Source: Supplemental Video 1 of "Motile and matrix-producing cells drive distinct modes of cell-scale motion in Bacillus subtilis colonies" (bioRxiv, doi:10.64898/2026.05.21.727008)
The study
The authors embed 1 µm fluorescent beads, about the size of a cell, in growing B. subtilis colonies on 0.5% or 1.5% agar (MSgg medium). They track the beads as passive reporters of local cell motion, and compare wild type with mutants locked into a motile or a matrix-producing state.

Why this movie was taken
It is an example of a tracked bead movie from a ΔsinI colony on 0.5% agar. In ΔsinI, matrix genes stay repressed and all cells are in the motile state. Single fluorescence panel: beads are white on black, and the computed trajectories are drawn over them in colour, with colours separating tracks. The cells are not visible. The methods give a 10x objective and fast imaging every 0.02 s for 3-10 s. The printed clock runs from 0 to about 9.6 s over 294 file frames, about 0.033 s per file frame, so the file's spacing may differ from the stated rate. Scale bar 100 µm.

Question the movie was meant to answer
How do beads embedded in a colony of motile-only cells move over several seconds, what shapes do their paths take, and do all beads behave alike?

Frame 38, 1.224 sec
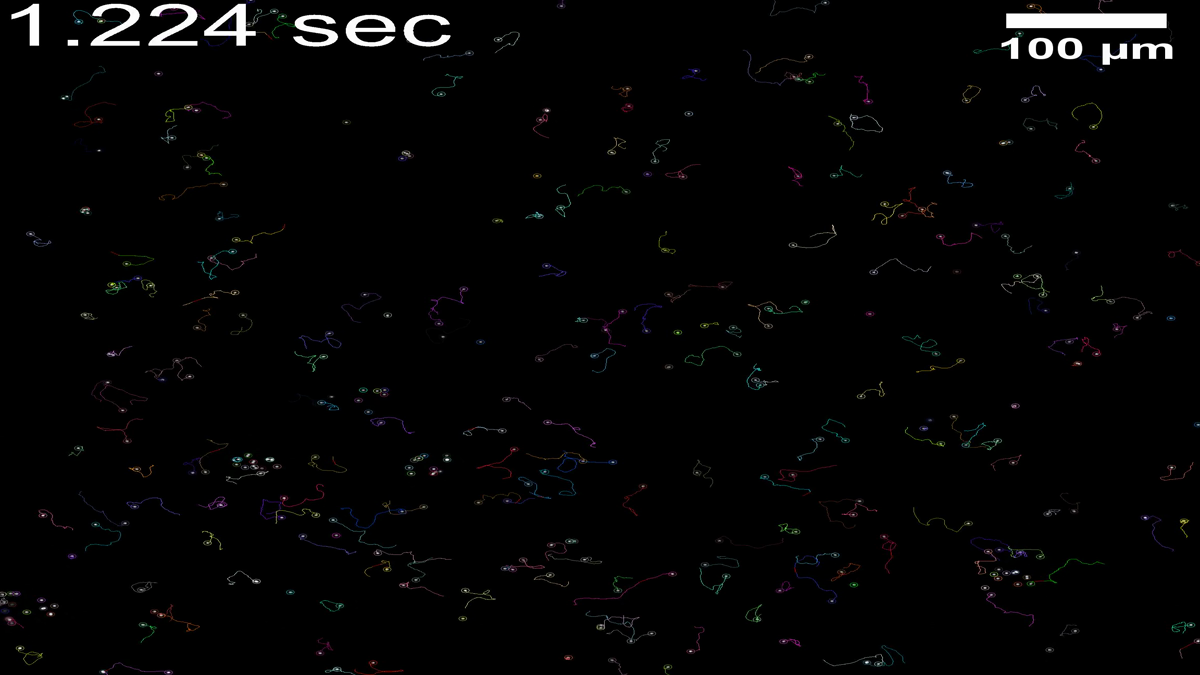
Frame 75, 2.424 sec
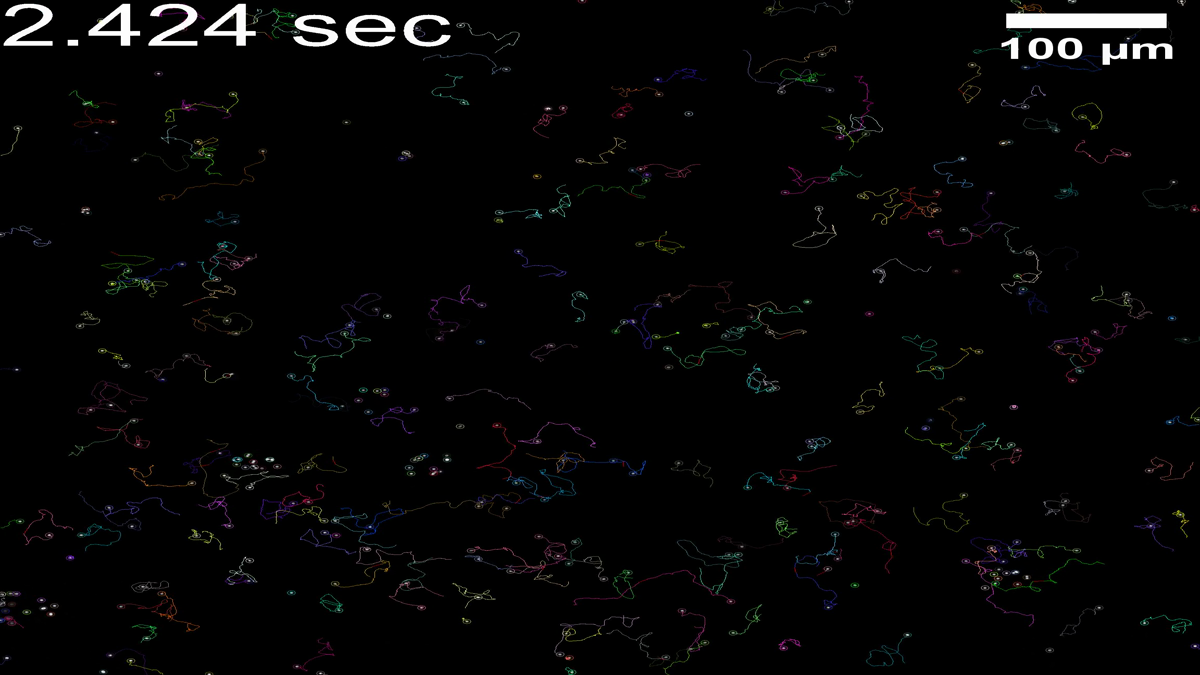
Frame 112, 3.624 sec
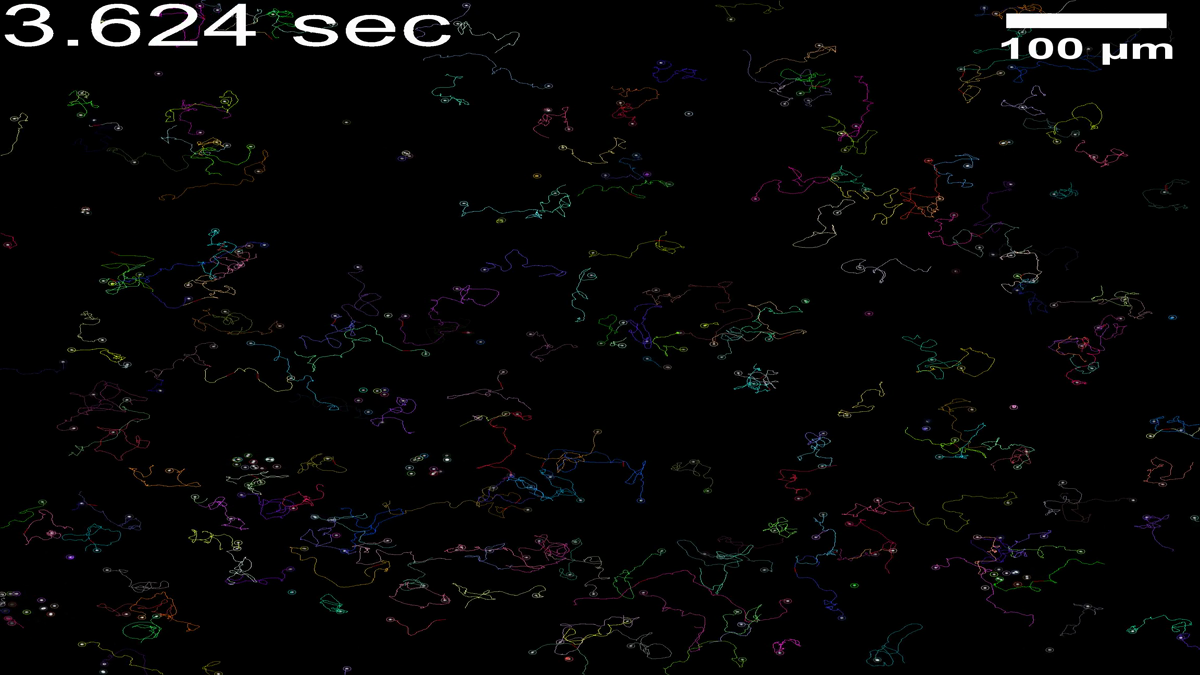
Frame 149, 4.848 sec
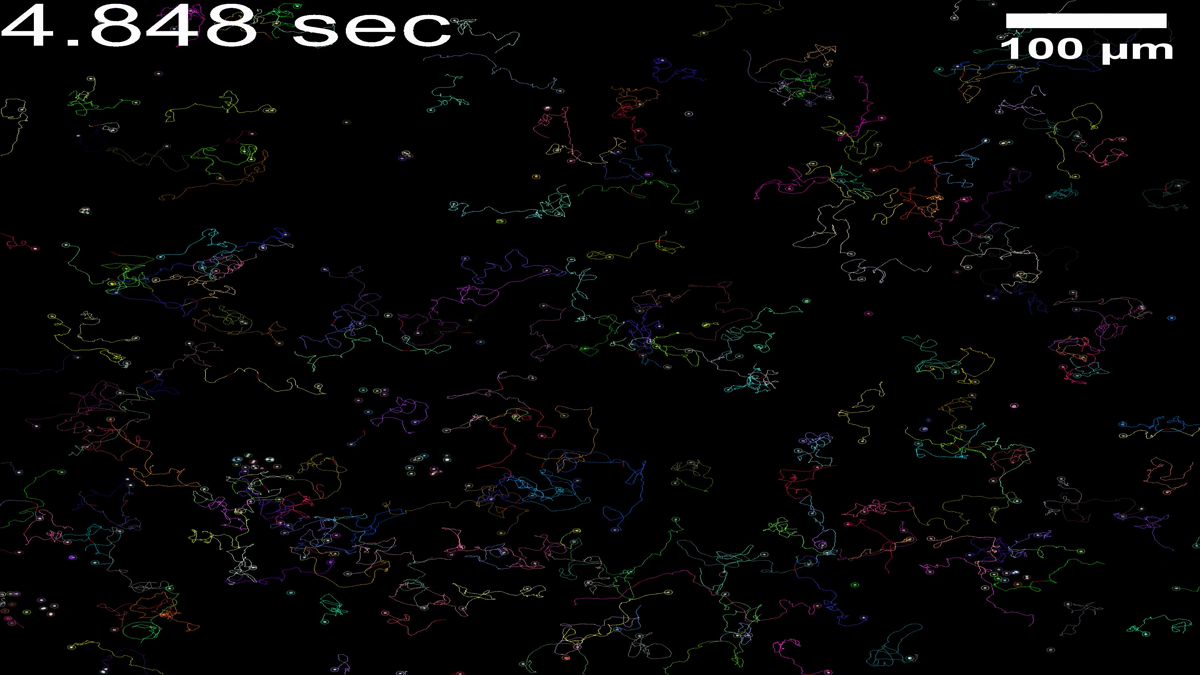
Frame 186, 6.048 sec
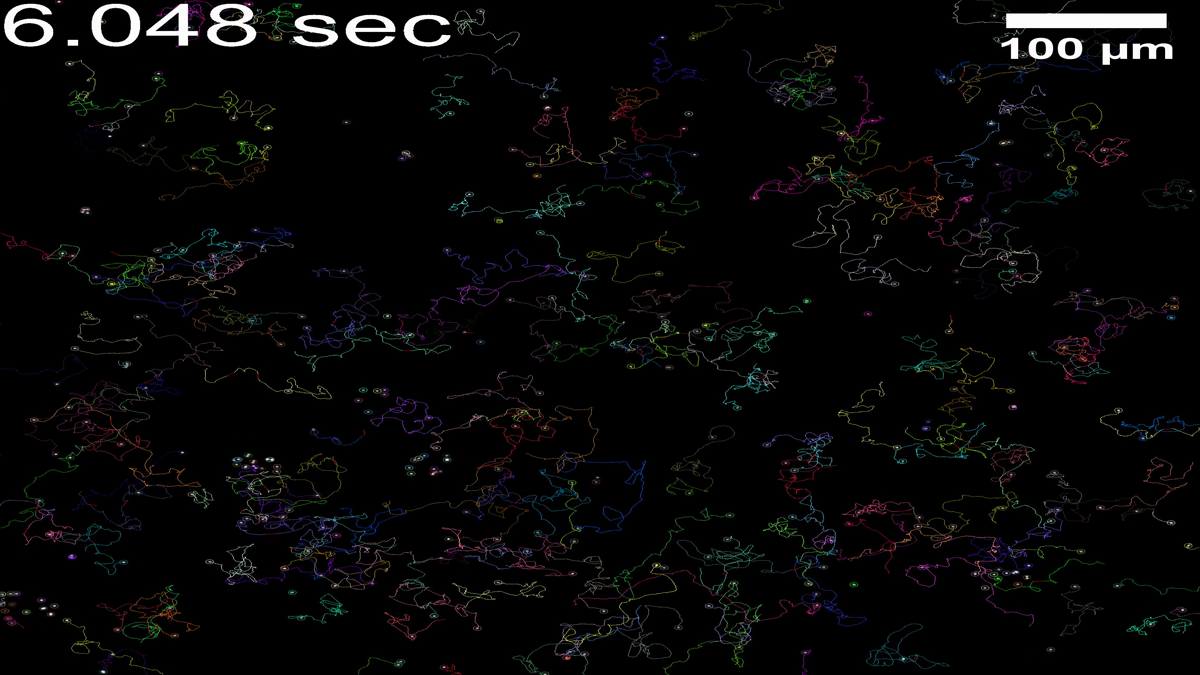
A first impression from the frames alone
A bead that moves yet loops in one patch about 15-20 µm wide for almost the whole movie. Seen: a single-colour track beside a fixed bead keeps redrawing small loops from about 0.5 s to 9.6 s without leaving its patch, while neighbours travel tens of µm. Inference: a typical mobile bead in the notes (about 35 µm/s, heading memory about 0.13 s) spreads at roughly 80 µm²/s. Staying inside a patch this small for 9 s would then be extremely unlikely by chance. This differs from the shorter confinements, many of which ended and which the notes put down to a random walk. The bead may be in a third state between driven and fixed: weakly driven, tethered by a slack strand, or held in a shallow pocket or quiet layer near the agar. If so, the split into 'driven' and 'fixed' in the notes is too simple.

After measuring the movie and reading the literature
Looping bead is probably an ordinary driven bead
A tracer bead in a swarm of motile bacteria seemed penned into one small spot, but it moves about as fast as its neighbours, wanders over an area about twice as wide as claimed, leaves and returns, and is most simply one of the more compact paths among many randomly pushed beads.

The question is whether a bead in a colony of motile-only cells can be driven and yet held, which would add a third state between driven and fixed. What follows is about one bead in one movie.

The track exists: one bead, found in 294 of 294 frames, near an isolated fixed bead. The reader's size is wrong. The movie is a square field stretched to 16:9, as the oval bead rings and the paper's square copy in Fig 2F show. In corrected units the bead covers 44 by 33 µm between 0.5 and 9.6 s. It stays in a patch of 17 by 24 µm only until about 4.6 s, then travels out, returns, and leaves on the other side.

It is not weakly driven: 34 µm/s against a median of 37 among 146 mobile tracks, while the fixed neighbour reads 7 µm/s from localisation noise.

The evidence against chance comes first. Paths built from other beads' moves are this compact in 2-5% of cases. For 28 full-length tracks that predicts about one; three were seen, this bead being the third. The excess is mild, with a chance of 0.04 to 0.14. The bead also has a low spreading rate and a clear tendency to turn back in its first half.

Against a lasting hold, its pull toward its own centre is within the range of unconfined surrogate paths, and its own moves in random directions give so compact a path about one time in five. A simulated strong spring gives a radius of gyration near 5 µm rather than 12. Confinement also does not stay with a bead: across 146 tracks the first half does not predict the second (rank correlation 0.03 for both spreading rate and radius of gyration), and this bead's rate rises from 18 to 55 µm²/s. A weak, long tether or a passing eddy is not excluded. The cause is untested, because cells and flow are not visible.

Lingering of tracers among swirls in B. subtilis swarms, and loops of colloids in bacterial films, are in print. The paper plots this path among all others in Fig 2G, describes ΔsinI paths as diffusive with directed stretches, and shows a path with tight knots in Fig S6. The other two movies cannot test this: both are small and last about 5 s, and the WT one could not be tracked.

The most likely reading is an ordinary driven bead from the compact end of the range. It does not call for a third state.

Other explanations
Transient eddy or local slow-spreading spot during the first 4.6 s (about 8%): for, first-half velocity reversal at the 1st percentile and D at the 3rd; against, picked after the fact and gone in the second half (24th and 30th percentile). Needs the cells or flow, which are not shown.

Loose tether or slack strand for the whole movie (about 2%): for, the return to the same place and the turnover of the displacement curve; against, a 44 µm range, 19 to 44 µm from the fixed bead, and a pull no stronger than chance. Matrix genes are repressed in this strain (background). A weak, long tether is not excluded.

Shallow pocket or quiet layer (about 3%): for, low early D; against, ordinary speed, the bead leaves, and the nearest other track (centre 32 µm away) has D 168 µm²/s. Depth is not measured.

Several beads joined (under 1%): unbroken colour-matched track.

Display: the 16:9 stretch distorts sizes judged by eye; how far it caused the reader's estimate is inference.

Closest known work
Nearest: PMC6881698 (opened by passages). Gold nanorods above a B. subtilis swarm alternate between 'lingering' in a small area, where surrounding swirls cancel, and jumping. Same: transient lingering of a passive tracer with no tether. Differs: 40 x 84 nm rods in the upper fluid, and the swirls are measured.

PMC11509676 (opened by passages): colloids in quasi-2D Serratia suspensions make localised random walks and loop-like paths, ballistic below 0.2 s and diffusive beyond about 0.5 s. Same: loops and local walks. Differs: species and density.

PMC9145994, PMC4598630, PMC4613199: search listings only, not opened.

Left as new: nothing beyond one more example, in ΔsinI.

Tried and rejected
First tracker broke the target at overlaps; replaced by one with colour and motion prediction. Slow tracks with Rg 8-10 µm (318, 942, 1266, 694) looked like an intermediate class, but in overlays most appeared to follow drawn lines rather than beads, so the mobile set excludes tracks under 20 µm/s. To test for a slow class without clutter I used the first 1.2 s: of 223 beads, 6 lie between 12 and 22 µm/s, 146 above and 71 below; the target is in the driven group. Those 6 were not checked by eye. The two-state split is therefore not proven to be complete; it is only not challenged by this bead. Long tracks are a selected sample: requiring simulated paths to stay in the field changed little, but loss by focus was not modelled. Scale bar misread, corrected.

